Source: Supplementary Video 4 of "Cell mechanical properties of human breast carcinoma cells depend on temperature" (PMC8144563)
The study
The authors bind 4.5 µm superparamagnetic beads coated with fibronectin to cultured MCF-7 and MDA-MB-231 human breast carcinoma cells, pull on them with a magnetic tweezer at 25 to 45 °C, with or without cytoskeletal drugs, and track the bead to measure cell mechanics.

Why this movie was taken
It shows a representative MCF-7 cell at 25 °C, measured at the end of an experiment (a dish is measured for up to 40 min); companion movies show the start of the experiment, the other cell line and 45 °C. No drug is mentioned for this movie. Single panel, grey-scale camera images from an inverted microscope at 40-fold magnification, no fluorescent marker. The bead is the small dark round object; the tweezer has a sharp conical needle tip, placed near the bead without touching the cell. Protocol: a constant 1 nN force for 2 s, then force off for 2 s. The frame interval is not stated and no clock is printed. Scale bar 10 µm.

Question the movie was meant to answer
How do the bead and the cell behave during and after the force pulse, and what does the cell look like late in an experiment?

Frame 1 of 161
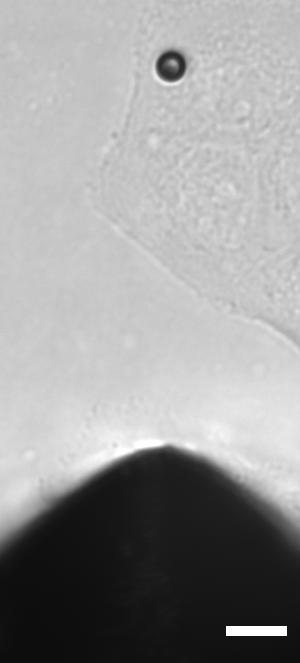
The system is an adherent MCF-7 epithelial carcinoma cell with a fibronectin-coated bead as a mechanical handle on its upper surface. In other cells, fibronectin beads engage integrins, which couple through talin and vinculin to cortical actin. A pull on the bead should therefore load the adhesion, the actomyosin cortex and the deeper cytoskeleton, including keratin filaments. Such networks usually answer in two ways: an elastic part stretches and springs back, while crosslink turnover and filament slippage let the bead creep and leave some displacement unrecovered. A 1 nN pull for 2 s, then 2 s of release, probes both; at 25 °C, slower motor and bond kinetics probably affect the balance.

The cell is still well spread late in the experiment: its margin is thin and continuous, drawn into a blunt corner with gently curved edges, as expected where tension runs between anchored points, and no blebs or rounding are visible. Granular organelles fill the cytoplasm, and a faint rounded outline in the thicker interior is probably the nucleus. The bead sits over the thin periphery, about 5 µm inside the margin, so it probably probes cortex rather than nucleus. The needle tip lies roughly 60 µm away, clear of the cell. One frame cannot show whether force is already on, but it gives the reference position.

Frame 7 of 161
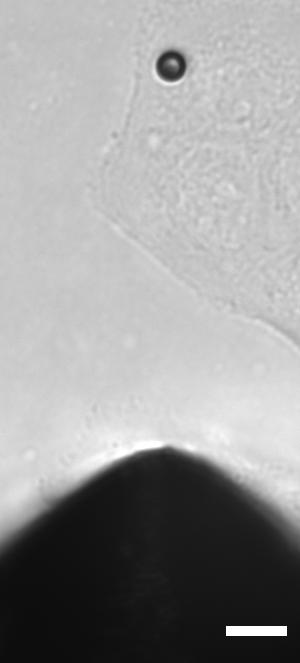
The cell and its bead did not visibly change over these frames. The bead keeps its place relative to the margin and the nearby granules to within about 0.02 µm, and the edge shows no protrusion, retraction or blebbing. This fits a resting baseline before the pull. It also says something about the anchorage: a free 4.5 µm bead would probably wander by a tenth of a micrometre or more even in a fraction of a second, so such stillness points to a bead held by its adhesion and the cortex beneath.

If the 1 nN force were already on and steady, the cortex should still be creeping, and no such drift toward the needle is present. Force not yet applied is therefore the better reading. The needle edge shifts very slightly without any matching shift of the bead relative to the cell, so that movement belongs to the instrument and not to a cellular response.

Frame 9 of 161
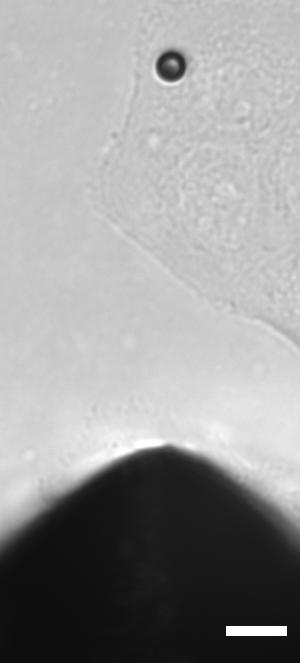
The MCF-7 cell and its bead again show no response: the bead keeps its position relative to the margin and nearby granules to within about 0.02 µm, and the cell edge stays spread without ruffling, retracting or blebbing. The needle edge moves by no more than about 0.2 µm toward the cell while bead and margin stay together, so this is probably vibration of the instrument and not an approach of the tip.

For the cell, the adhesion and the cortex beneath the bead are therefore probably still at their resting load. A constant pull would be expected to draw the bead toward the tip, quickly at first and then by slower creep, and neither phase is present. Only a force far weaker than 1 nN, or an implausibly stiff attachment, would leave so little strain.

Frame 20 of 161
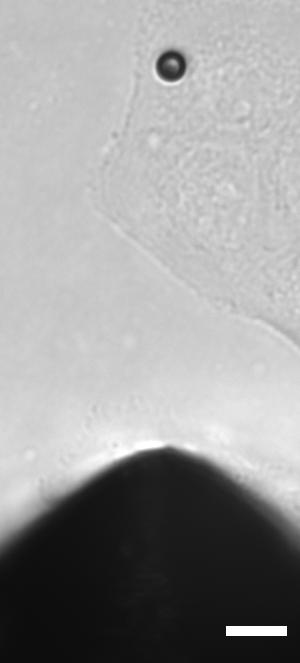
The MCF-7 cell still holds its bead without displacement: across eleven more frames, the bead stays within about 0.02 µm of its starting place relative to the thin margin and nearby granules, and the blunt corner and gently curved edges keep their shape. If a sustained 1 nN pull had begun, creep would be expected to add up over successive frames, so the absence of even slow drift means that the adhesion and cortex are almost certainly not yet loaded. The steady margin also means that any actin turnover or motor activity, probably continuing at 25 °C, produces no net protrusion or retraction on this short timescale.

The needle edge settles back by about 0.2 µm and neither bead nor margin follows, which fits the instrument vibration already described.

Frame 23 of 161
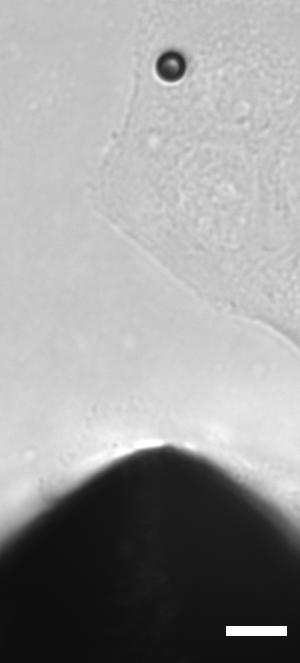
The MCF-7 cell and its bead still show no response over these three frames. The bead stays within about 0.02 µm of its resting place, and the blunt corner and lower edge neither advance nor retract, so the adhesion and the cortex beneath it are still at resting load. Three frames add little to the earlier baseline, but they show no onset of the quick displacement expected from a viscoelastic cortex under a step pull.

The needle edge shifts again, now about 0.2 µm toward the cell, while the bead and margin do not follow. This back-and-forth fits vibration of the instrument and says nothing about cell mechanics.

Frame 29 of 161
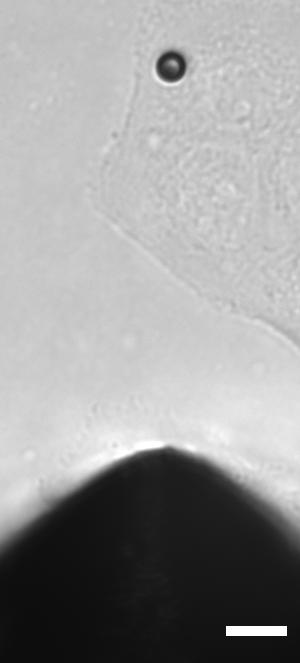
The MCF-7 cell begins to yield: the pull has just come on. Through frame 27 the bead rests at its baseline; in frame 28 it jumps about 0.07 µm toward the needle, and by frame 29 it is about 0.09 µm away from its resting place, while the thin margin and the granules a few micrometres off hold still. A step completed within one frame and aimed straight at the tip is what a sudden magnetic load on the bead should produce.

This first displacement is probably mostly elastic stretch of the integrin adhesion and the actin cortex beneath it, with some fast creep mixed in, since a single frame interval cannot separate them. The cell's own traction is an unlikely cause, because actin flow in other cells carries integrin-bound beads inward over tens of seconds to minutes, not within one frame. The bead moves with its attachment intact, and the edge neither ruffles nor retracts.

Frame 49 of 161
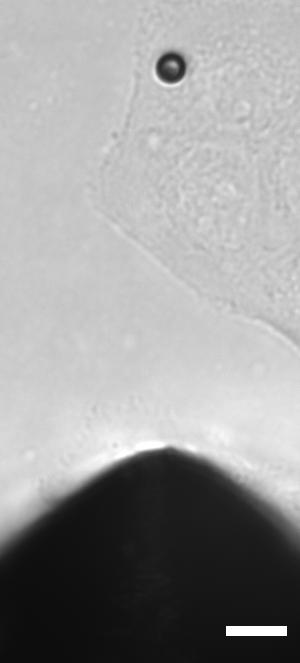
The MCF-7 cell is creeping under the sustained pull: its bead advances from about 0.09 µm to about 0.28 µm toward the needle, quickly over the first ten frames and then at roughly a third of that pace. The margin and the more distant granules hold their places, so the yielding is confined to the surroundings of the bead.

This fast-then-slow advance is the signature of a viscoelastic network. The adhesion and cortex first stretch; crosslinks then release and rebind and filaments slide, letting the bead drift further at constant force. The slowing without a plateau argues against a single spring and dashpot, and in other MCF-7 cells at 37 °C such creep follows a weak power law (PMC7417586). The actin cortex, and perhaps keratin coupled to it, probably carries the load. The bead also slides about 0.02 µm sideways toward the nearer margin, perhaps because that thin edge is anchored differently from the thicker interior. The rest of the cell neither retracts nor blebs.

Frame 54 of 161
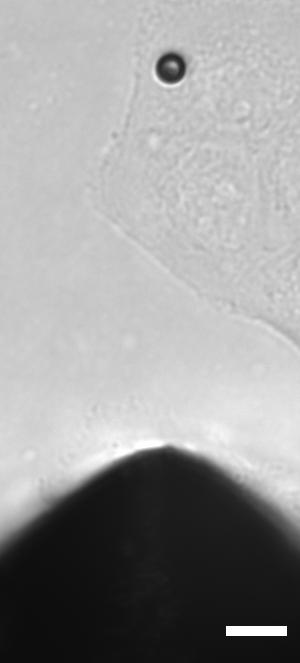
The MCF-7 cell goes on creeping, now slowly: the bead gains about 0.03 µm over these five frames and sits about 0.31 µm toward the needle from its resting place. The nearby granules, the thin margin and the blunt corner stay in register, so neither the adhesion nor the surrounding cytoplasm gives way abruptly.

The cortex is in the late phase of creep, when most of the quick elastic stretch is over and crosslinks and filaments probably rearrange a few at a time. An adhesion peeling off the bead would be expected to speed the bead up; instead it keeps slowing, which suggests that the linkage from integrins to actin is holding under 1 nN. The needle edge jitters as before, about 0.2 µm toward the cell, and the bead does not copy it, so its advance is a property of the cell.

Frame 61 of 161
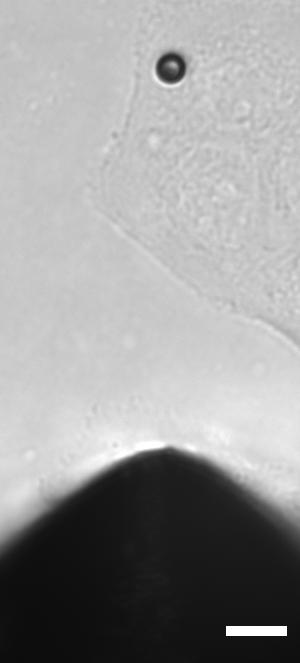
The MCF-7 cell yields a little further under the steady pull: the bead gains about another 0.03 µm over these seven frames and now sits about 0.35 µm toward the needle. The blunt corner and lower edge hold, with no sign of the adhesion peeling or of the cortex as a whole being drawn toward the tip.

The creep keeps slowing but does not stop. A single elastic element with one viscous brake would by now be levelling off; a network with crosslinks that release over a wide range of lifetimes goes on yielding, as here. The stillness of the margin, a few micrometres from the bead, means that the strain is taken up in a small region, probably the cortex around the adhesion, with the thin edge perhaps pinned by its own substrate adhesions. The needle edge jitters away from the cell by about 0.2 µm and the bead does not follow.

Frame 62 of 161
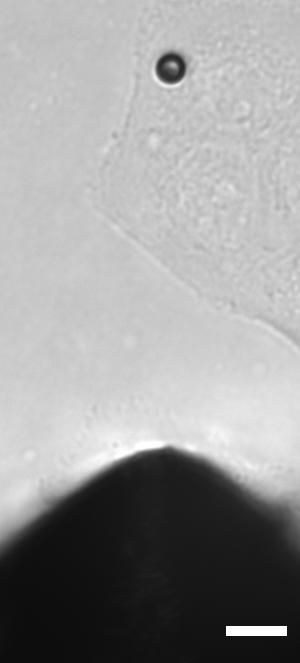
The MCF-7 cell keeps its loaded bead in place over this single frame, about 0.35 µm from rest; one step of the slow creep is too small to resolve. Meanwhile a blurred dark mass arrives on the needle's flank: a faint shadow is already there in frame 61, and the mass is settled in frame 62. It is probably one or more unbound superparamagnetic beads captured from out-of-focus medium, though other debris cannot be excluded.

A free 4.5 µm bead under about 1 nN would be slowed only by water and should travel at roughly 20 mm/s, fast enough to reach the needle between frames. The cell's own bead has moved only about a third of a micrometre since the pull began, so the contrast shows how firmly the integrin adhesions and actin cortex resist the load. The arrival does not jolt the bead or the margin, so it did not noticeably change the force on the cell.

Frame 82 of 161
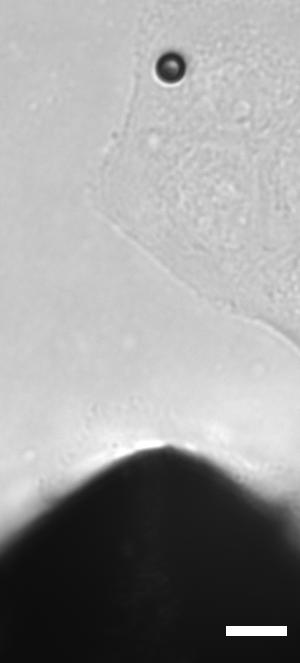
The MCF-7 cell is released and recoils. The bead first creeps on to about 0.38 µm from rest at frame 74; in frame 75 it springs back about 0.05 µm, and by frame 82 it has regained well over a third of its excursion and sits about 0.24 µm from rest. The switch from steady advance to abrupt return marks the end of the pull. Loading lasted 47 frames, which at 2 s per pulse means about 43 ms per frame.

The fast part of the return is elastic energy stored in the adhesion and actin cortex being given back. The whole of the creep does not come back with it, as expected if crosslinks rebound in new positions during the pull. An excursion of 0.38 µm at 1 nN is a local stiffness near 2.6 nN/µm at the end of the pulse. The dark mass stays on the needle's flank, held by sticking or residual magnetism. The bead stays attached, and the cell edge neither retracts nor blebs.

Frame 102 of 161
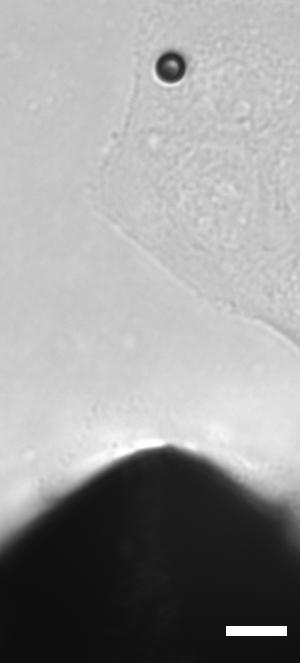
The MCF-7 cell is still recovering, but slowly: the bead drifts back about 0.05 µm over these twenty frames, from about 0.24 to about 0.19 µm from rest, so about half of the excursion is now regained. The margin and the more distant granules hold their places.

The quick elastic rebound is over, and what remains is a viscous return in which the stretched network drags its bead back against its own rearranging crosslinks. This slow tail is expected of power-law material: the pull is over, yet the creep it started relaxes over times longer than the pulse itself. Part of the offset may also be held by bonds that re-formed while the bead was displaced, and the two cannot be told apart yet. The small sideways slip toward the nearer margin, about 0.05 µm, does not come back with the rest. The cell stays spread, keeps hold of its bead, and shows no blebbing or retraction.

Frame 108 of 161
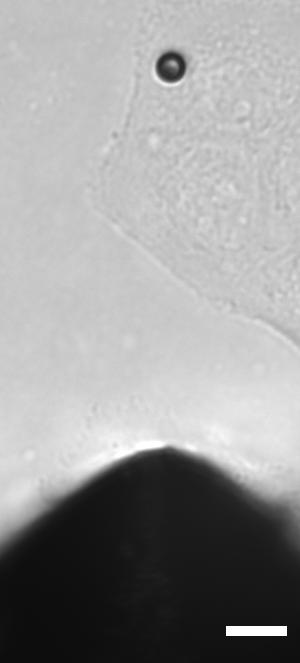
The MCF-7 cell continues its slow recovery, though six frames add little: the bead moves back by about 0.02 µm, just above what can be measured, and sits about 0.18 µm from rest. The granules, the thin margin, the blunt corner and the lower edge keep their places.

The return keeps slowing, as expected when the parts of the actin cortex and adhesion that relax quickly have already done so and only the slowest rearrangements are left. The needle edge settles away from the cell by about 0.2 µm and the bead does not follow, again consistent with instrument jitter. The dark mass still clings to the needle although the pull is over, so some residual magnetism is possible; a weak remaining tug on the bead could then contribute to the slowness, though sticking of the mass is an equally simple explanation.

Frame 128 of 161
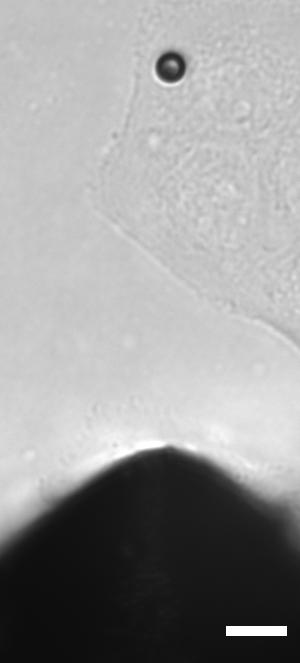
The MCF-7 cell has nearly stopped recovering. Over twenty more frames the bead returns by only about 0.02 µm and remains about 0.16 µm from rest. The blunt corner and lower edge hold their shape, without ruffling, retraction or blebbing.

At about 43 ms per frame, this interval passes 2 s after the release, the end of the stated force-off period, with about 57% of the excursion regained and no second pull. The integrin adhesion and actin cortex have thus given back what they stored elastically and part of what crept. The rest is either still relaxing very slowly or held by crosslinks and filaments that settled in new places during the pull. The cell keeps its bead and its spread shape, so the lasting change is local to the adhesion and its surroundings and not a change in the cell as a whole.

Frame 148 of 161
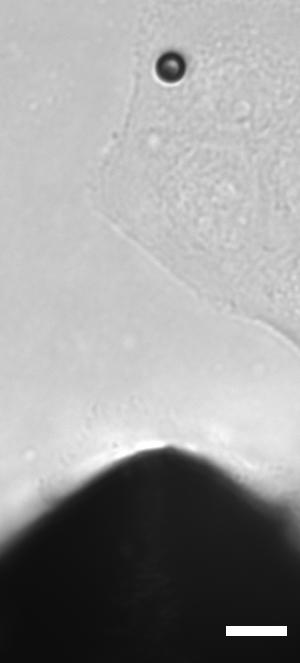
The MCF-7 cell and its bead barely change over these twenty frames. The bead moves back by about 0.01 µm, close to the limit of measurement, and stays about 0.15 µm from rest; the blunt corner and lower edge neither ruffle, retract nor bleb.

The offset that remains is real, many times larger than the scatter of the bead's position before the pull. Its persistence for about 3 s after release suggests that rearranged crosslinks or a shifted adhesion hold at least part of it, though a power-law network would also return this slowly. The cell shows no active reaction around the bead, such as local contraction dragging it back; in other cells, reinforcement of loaded integrin adhesions usually builds over seconds to minutes, so its absence here is weak evidence.

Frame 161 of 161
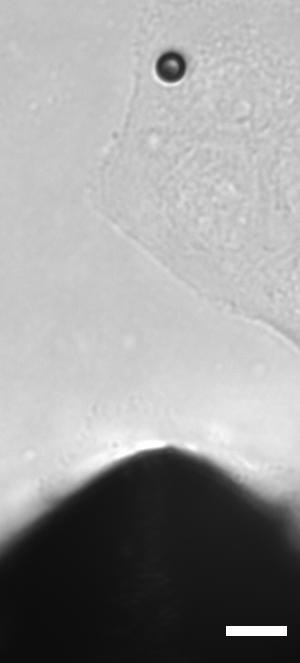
The MCF-7 cell ends the movie with its bead still about 0.14 µm from rest, having regained about 63% of the 0.38 µm it yielded to the pull. The bead creeps back by perhaps another 0.01 µm in these last frames, and the cell edge still shows no ruffling, retraction or blebbing.

Much of the remainder need not be permanent. If the creep during loading is extended as a power law, simple slow relaxation would leave about 0.10 µm at this time; the bead sits slightly farther out, so a few hundredths of a micrometre may be true plastic rearrangement, or the trace of a weak residual pull from the needle. The sideways slip toward the margin, about 0.03 to 0.04 µm, also mostly remains, which favours some lasting shift of the adhesion or its anchoring.

The persistent spreading argues against gross damage late in the experiment. Whether the cell stiffened during it, for example through adhesion reinforcement or cortical remodelling, cannot be judged from this cell alone.

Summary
The MCF-7 cell holds a fibronectin bead over its thin periphery, probably through integrins linked to cortical actin, and answers one pull with creep and incomplete recoil. Through frame 27 the bead rests, still to about 0.01 µm. In frame 28 it jumps about 0.07 µm toward the needle, then creeps ever more slowly to 0.09 µm (frame 29), 0.28 µm (frame 49), 0.35 µm (frame 61) and 0.38 µm (frame 74). In frame 75 it springs back. It sits 0.24 µm from rest at frame 82, 0.19 µm at frame 102 and 0.14 µm at frame 161, about 63% recovered. The 47 loaded frames match the 2 s pulse if a frame lasts about 43 ms; no second pull follows. A dark mass, probably captured beads, reaches the needle during the pull (frames 61 to 62) and stays after release. The cell remains spread throughout.

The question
Answered for the bead. It moves toward the needle in a quick step and slowing creep, and on release regains a little over a third at once, half by frame 102 and about 63% by the end. Loading fits a power law with exponent about 0.40 to 0.43, better than a single spring and dashpot. With the convention the same kind of instrument used before, the displacement of about 0.29 µm at 1 s corresponds to roughly 480 Pa, near the published MCF-7 averages at 37 °C of 420 Pa and exponent 0.39 (PMC7417586). These values assume a 2 s pulse and a 1 nN force. Late in the experiment the cell is attached and spread, with a continuous margin and no blebs, rounding or bead loss. In the companion movie from the start of an experiment at 25 °C, the MCF-7 bead moved about 0.5 µm and recovered less than half. One different cell each cannot show that cells stiffen with time.

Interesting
1. The deformation is confined: the margin and the granules 5 µm or more away move by only about 0.02 µm or less while the bead moves 0.38 µm. Cortical actin, perhaps with keratin or nearby substrate adhesions, may absorb the load locally. The still margin is fairly certain; the mechanism is a guess. Traction microscopy with labelled actin and keratin, or beads over the thick interior, would test it.

2. The recovery is incomplete, and most of the shortfall may be slow relaxation: extending the loading power law leaves about 0.10 µm at the last frame, against 0.14 µm observed. The extra few hundredths could be crosslink or adhesion rearrangement, or a weak residual magnetic pull. Confidence is moderate that an offset remains and low for its cause. A longer release, repeated pulses and actin or myosin inhibitors would distinguish these.

3. The bead slides about 0.04 µm sideways toward the nearer margin during the pull, and this slip hardly recovers although the main displacement does. It could mean that the adhesion shifted, or that the thin edge and thicker interior resist differently. Confidence is low to moderate because the slip is small. Beads at different distances from the edge, with labelled paxillin and actin, would test it.

